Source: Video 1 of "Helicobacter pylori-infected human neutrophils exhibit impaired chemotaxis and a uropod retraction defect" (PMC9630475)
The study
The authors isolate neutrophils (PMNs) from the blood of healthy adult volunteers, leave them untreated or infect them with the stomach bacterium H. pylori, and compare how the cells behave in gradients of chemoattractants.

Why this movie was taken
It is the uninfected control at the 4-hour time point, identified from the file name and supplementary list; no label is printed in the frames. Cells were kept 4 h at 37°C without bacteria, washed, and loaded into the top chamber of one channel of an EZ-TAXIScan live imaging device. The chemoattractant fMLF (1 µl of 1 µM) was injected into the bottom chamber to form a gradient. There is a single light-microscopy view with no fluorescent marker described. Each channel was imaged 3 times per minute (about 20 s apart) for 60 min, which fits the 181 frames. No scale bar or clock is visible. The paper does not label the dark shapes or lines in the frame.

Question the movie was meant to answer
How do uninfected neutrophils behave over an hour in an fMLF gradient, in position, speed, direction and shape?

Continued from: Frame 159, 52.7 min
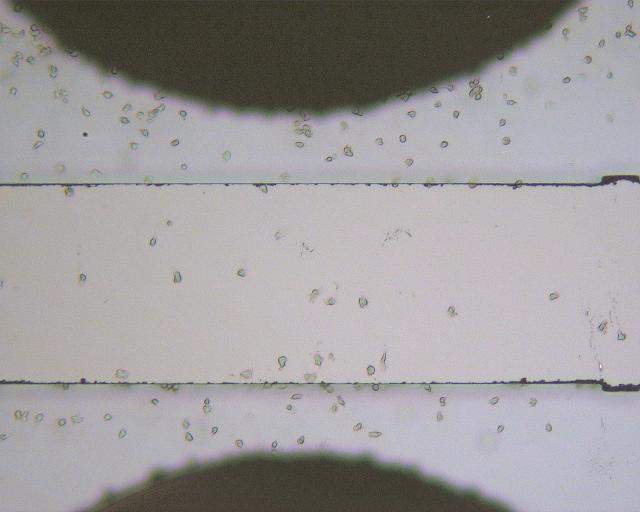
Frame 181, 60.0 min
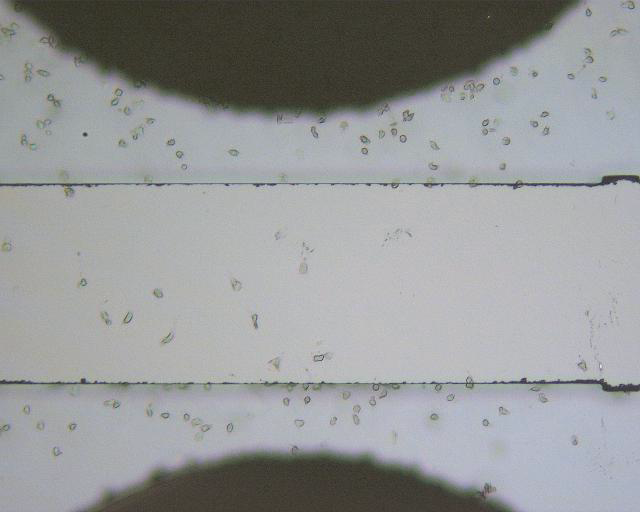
The neutrophils end the hour still able to climb toward fMLF, but cells close together now obey the cue differently. Four newcomers resume recruitment after 52.7 min, averaging roughly 17 to 26 µm/min (assuming a 260 µm terrace), so the entry-side gradient survives. One crosses the old flecks and leaves them in place.

Another cell, starting beside the exit, crawls about 70 µm back down-gradient by 60 min and draws level with a fast newcomer heading the opposite way. Probably the reverser lost its directional bias while its actin engine kept running, perhaps through receptor saturation or desensitization. Another slides about 60 µm sideways near the exit. Two mid-terrace followers make only about 9 to 11 µm/min, and the distant follower stays nearly parked.

The slow newcomer and its small companion prove still tethered: a thread runs between them at 54.3 min, and by 55 min they share one outline, which is drawn back about 10 µm and then advances at about 15 µm/min, some three times the tethered pace. As in the end-of-track pair, contraction of the tether probably ended a tug between two parts of one cell.

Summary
Neutrophils read the fMLF gradient, in other work through FPR1, and convert it into polarity: Rac-driven actin growth at the front and myosin II contraction at the rear. Here a crowd at the near edge began crossing within the first minute. By 5.7 min it formed a loose band, and its leaders reached the far edge at about 16.7 min, averaging roughly 15 µm/min (assuming a 260 µm terrace, the channel length given for this type of device in PMC5374612). The first wave had crossed by about 25 min and spread beyond the exit. Single followers and small groups then kept entering until late in the hour, many at 17 to 26 µm/min, so a usable cue persisted. Sideways detours and reversals were rare before about 37 min and commoner later, mostly near the exit, while several edge cells stayed parked.

From 26 min a few cells were stretched sideways into two bodies joined by a thread. They crawled slowly while tethered, and faster once the parts separated or came back together.

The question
Uninfected neutrophils migrate persistently toward fMLF while repeatedly rounding, wedging, elongating and retracting tails. Position shifts from the near edge (0.0 min) to a band (5.7 min), then to a thin stream with cells beyond the exit (29.7 to 60.0 min). Typical up-gradient speed is about 12 µm/min, most cells lying between 5 and 20, with brief runs to about 31. For most of the hour it is higher near entry (about 13 to 16) than near the exit (about 9 to 10). Direction is strong early and less uniform after about 37 min (43.3, 52.7 and 60.0 min).

The movie answers this clearly for position and direction, but only partly for speed and shape: there is no scale bar, and fine protrusions are poorly resolved. Without a uniform-fMLF or no-fMLF control, it cannot separate chemotaxis from stimulated motility rigorously, nor show any infection effect.

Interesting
1. Single cells become two tethered bodies at about 26.0, 41.0, 41.3 and 46.0 min. Two pairs come back together near 49.7 and 55 min and then move two to three times faster; in another the tether lets go near 36 min and the smaller body stalls within about 5 min. I am fairly confident that one cell is stretched between two parts, less so that any piece is permanently severed. Nuclear and membrane dyes would show whether one body lacks a nucleus, and myosin II inhibition would test tether retraction.

2. Some cells turn back, one by about 16 µm before 25.3 min, one from the exit at about 49 min and another by 60 min, while newcomers still climb. Receptor saturation or desensitization is plausible, but a flattened local gradient would also fit. I am confident of the reversals, not the cause. A fluorescent gradient tracer, different fMLF doses and FPR1 internalization imaging would help.

3. One leader touches a dark particle at 14.0 min, has it at its rear about a minute later and tows it toward the exit. Rearward surface transport is likely, passive snagging possible. Beads with defined coatings would separate these.

4. Some cells stay parked at the near edge for much of the hour while others pass. They may be unresponsive, dying or trapped by the edge; my confidence in any cause is low. Viability dye, calcium imaging and FPR1 staining could distinguish these.

